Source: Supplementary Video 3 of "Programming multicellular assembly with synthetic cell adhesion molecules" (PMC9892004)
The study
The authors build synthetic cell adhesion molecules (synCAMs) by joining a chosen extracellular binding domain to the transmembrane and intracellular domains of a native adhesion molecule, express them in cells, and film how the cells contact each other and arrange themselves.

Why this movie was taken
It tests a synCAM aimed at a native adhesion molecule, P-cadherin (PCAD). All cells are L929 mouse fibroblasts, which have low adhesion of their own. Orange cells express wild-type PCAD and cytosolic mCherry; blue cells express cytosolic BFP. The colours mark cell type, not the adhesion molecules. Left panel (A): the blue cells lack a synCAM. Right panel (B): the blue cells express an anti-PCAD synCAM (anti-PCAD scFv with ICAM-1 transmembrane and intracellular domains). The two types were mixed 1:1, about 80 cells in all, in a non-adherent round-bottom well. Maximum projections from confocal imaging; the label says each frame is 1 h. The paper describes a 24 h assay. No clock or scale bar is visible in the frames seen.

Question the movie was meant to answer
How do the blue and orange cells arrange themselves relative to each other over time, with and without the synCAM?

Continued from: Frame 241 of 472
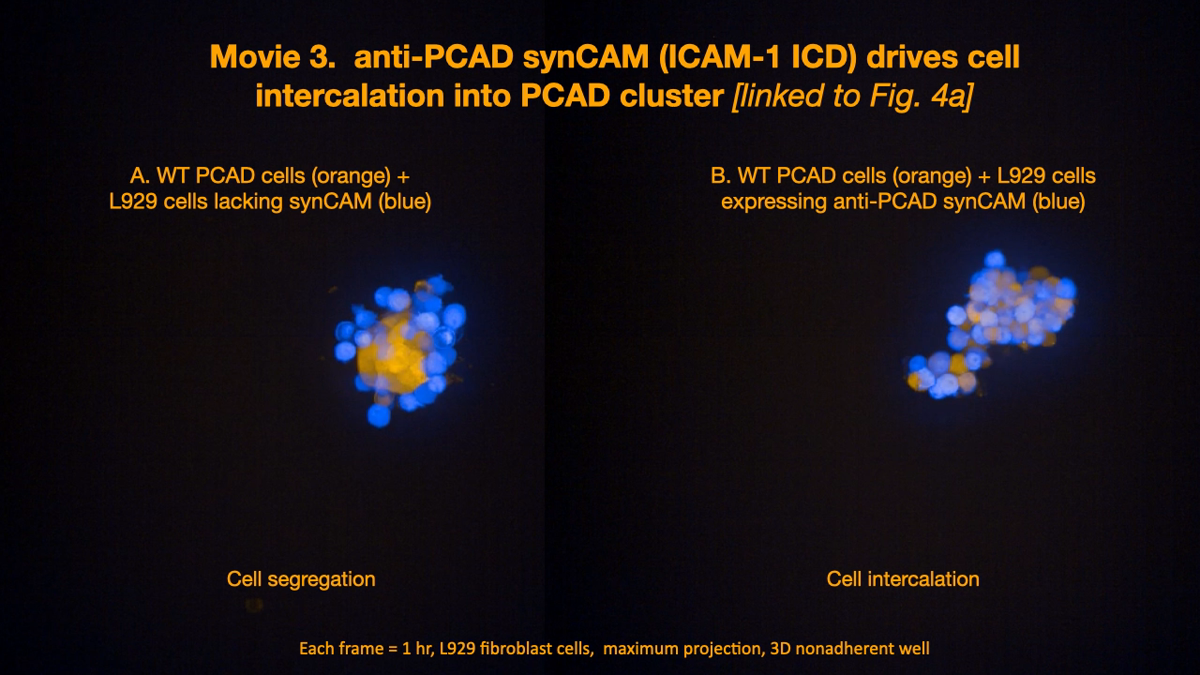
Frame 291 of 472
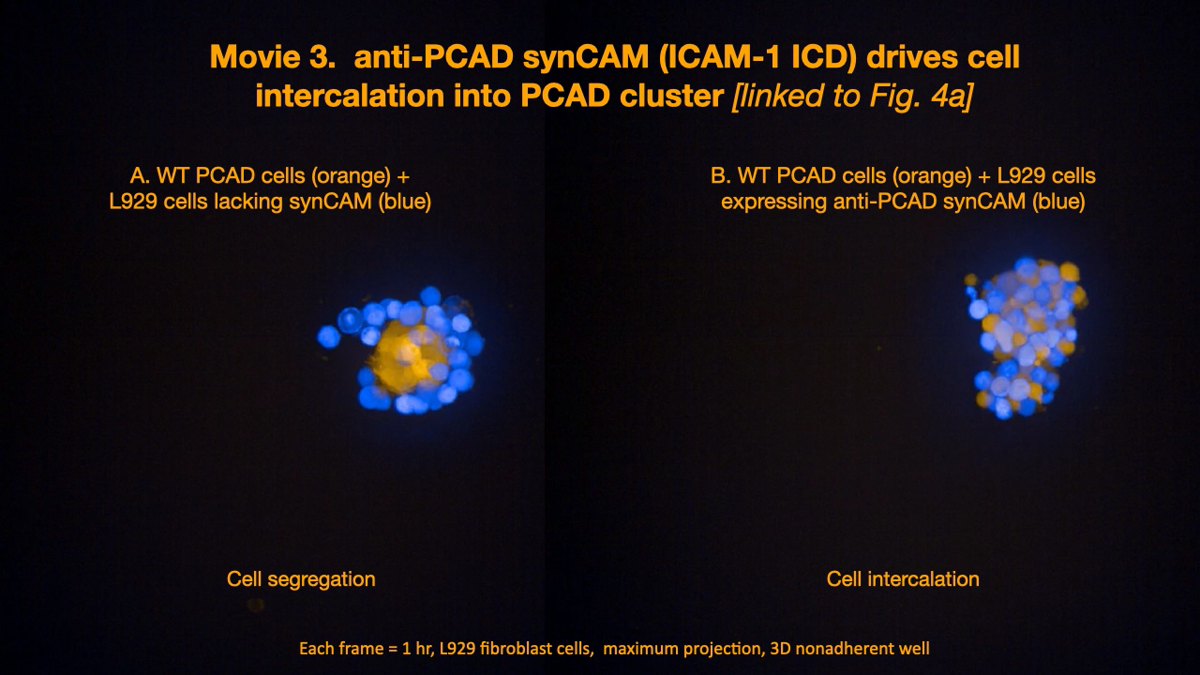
The synCAM aggregate is drawing its jointed lobe in against the body. The lobe swings round in the first of about five 1 h steps, and its neck then broadens from about two cell widths to three, most of it in the last two steps. The body keeps much the same orientation after the swing, so this looks like real contact gain, though tilt remains possible. New scFv–P-cadherin and cadherin–cadherin contacts probably zip the pieces together. Both cell types lie in the body, the lobe and at the rim, so P-cadherin cells have not been gathered into a core. Many cells are still rounded and the outline is not spherical, so compaction is partial.

In the control, the P-cadherin core stays whole while its BFP coat shifts. From about the third step one side of the core is nearly bare, and a single BFP cell stands clear of the group for that step. By the end, BFP cells project as a loose chain beside the bare side. Such mobility, with contact briefly lost, fits weak, nonspecific attachment: homotypic cadherin bonds hold the core, but nothing comparable anchors the BFP cells to it.

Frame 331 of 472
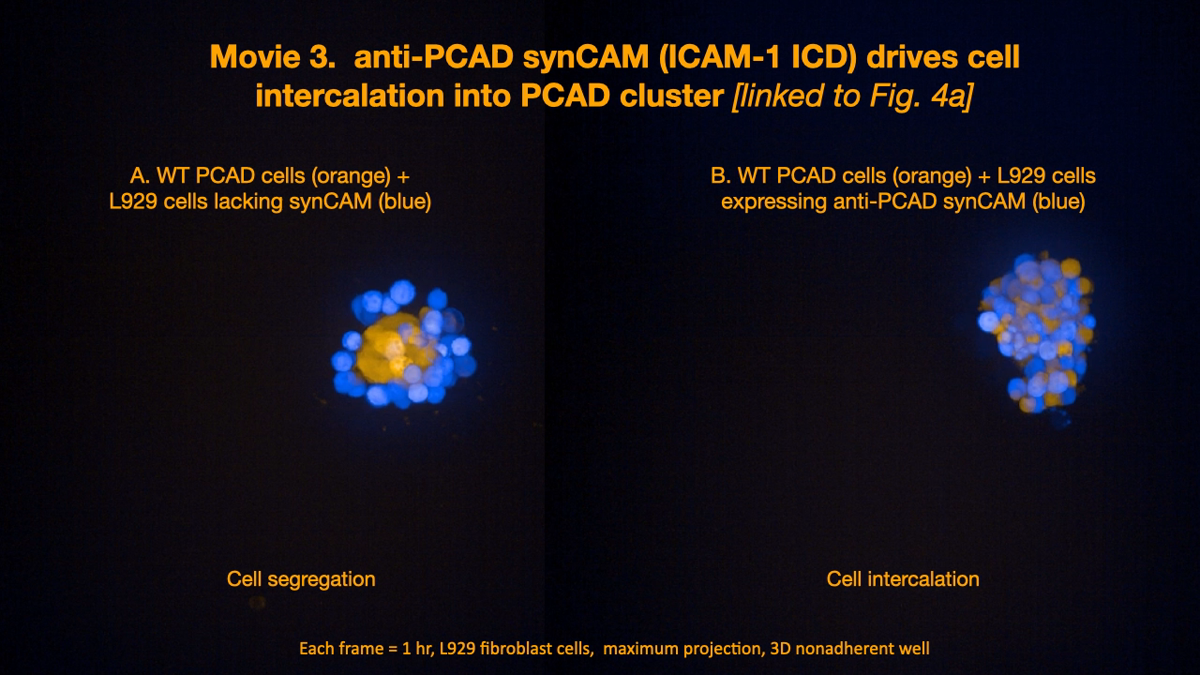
The synCAM cells and P-cadherin cells now form one tapered, mixed aggregate. In a single step early in this interval, probably 1 h, the waist keeps its width of about three cells while the lobe beyond it projects narrower, so the two pieces are no longer distinct in outline. A small mCherry and BFP cluster at the rim also no longer projects. New contacts may be pulling these edges in, though tilt could hide part of the gap. Both cell types still lie side by side throughout, and mCherry makes up about a third of the rim, so homotypic cadherin bonds have not expelled the synCAM cells. One large BFP profile gives way to small rounded pieces, and a faint BFP body hangs from the lobe's tip, possibly blebbing or dying cells.

In the same step, the control's projecting BFP chain disappears and BFP cells reappear along the core's bare side, while others arch loosely above it across a dark gap. mCherry is under a tenth of the rim there. The P-cadherin core stays whole, so its coat remains mobile and poorly anchored.

Nothing moves afterwards: the movie is holding its last time point, the 24th step, which matches the 24 h assay.

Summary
Two bonds shape these groups: P-cadherin joins P-cadherin cells to one another, and the synCAM's scFv should join BFP cells to P-cadherin cells. The movie holds its opening state to frame 70, then shows 24 steps ten video frames apart, each probably 1 h, and holds the last from frame 301. Both wells began as loose groups of about 90 round cells, mixed roughly as chance would place them.

In the control, P-cadherin cells gathered into strands within about 1–2 h (frames 71–81), bent and joined by about 5 h (frame 111), and formed a compact core by about 13 h (frame 191). By about 14–18 h (frames 201–241) the core was enclosed, with blurred cell borders and round BFP cells shifting loosely around it until 24 h. Widening cadherin contacts, probably coupled to actin, would explain this.

With the synCAM, the two types became more finely mixed in the first 2–3 h. A mixed body and side arm then stayed joined through repeated turning. The arm persisted as a jointed lobe and merged broadly with the body at about 18–24 h, without a P-cadherin core.

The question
Without synCAM, BFP cells segregate around a P-cadherin core; with it, the two types intermix. The movie answers the arrangement question clearly at the level of cell type: compare frames 1, 81, 191 and 331. At the end mCherry makes up about a third of the synCAM aggregate's rim but under a tenth of the control's.

The synCAM also does more than preserve the starting mixture. BFP–mCherry pairs rise from about 45% of neighbours at the start to about 60% after one step and two thirds after two or three, where chance would give 50%; the control shows no consistent rise. That is active intercalation, although later crowding in projection prevents the same count. The mechanism remains partly open: the bonds are unlabelled, and one aggregate is shown per condition. Some BFP cells also overlie the control core, probably as its coat.

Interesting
First, control BFP cells stay around the core at 24 h despite lacking synCAM, though their links open readily and one cell stands clear for a step. Weak residual adhesion, or confinement by the well, could hold them. The retention is clear, the cause uncertain; gentle shear and BFP-only cultures would test it.

Second, the synCAM aggregate stays elongated, with individually rounded cells, while P-cadherin cells in the control merge into a smooth core. The two whole groups nevertheless shrink alike, to just over a third of their starting projected area. Two other synCAM pairs with ICAM-1 tails, in the study's first movie, round into near-spheres by about 18 h, so that tail alone does not prevent compaction. Fewer cadherin neighbours could slow it here, or the scFv could block cadherin pairing. In other work, only one of three anti-P-cadherin antibodies disrupted adhesion, depending on where it bound [PMC5206748]. A non-blocking binder and membrane-labelled 3D contacts would separate these.

Third, a narrow mixed bridge or neck survives hours of turning (frames 81–241, hidden by tilt for part of it), with a broad flat BFP–mCherry contact in it at about 10–11 h. This suggests that heterotypic contacts bear load. The persistence is fairly sure, but the load is inferred and homotypic bonds may share it. Dual-pipette separation of BFP–mCherry pairs, with and without competing soluble P-cadherin, would measure bond strength.

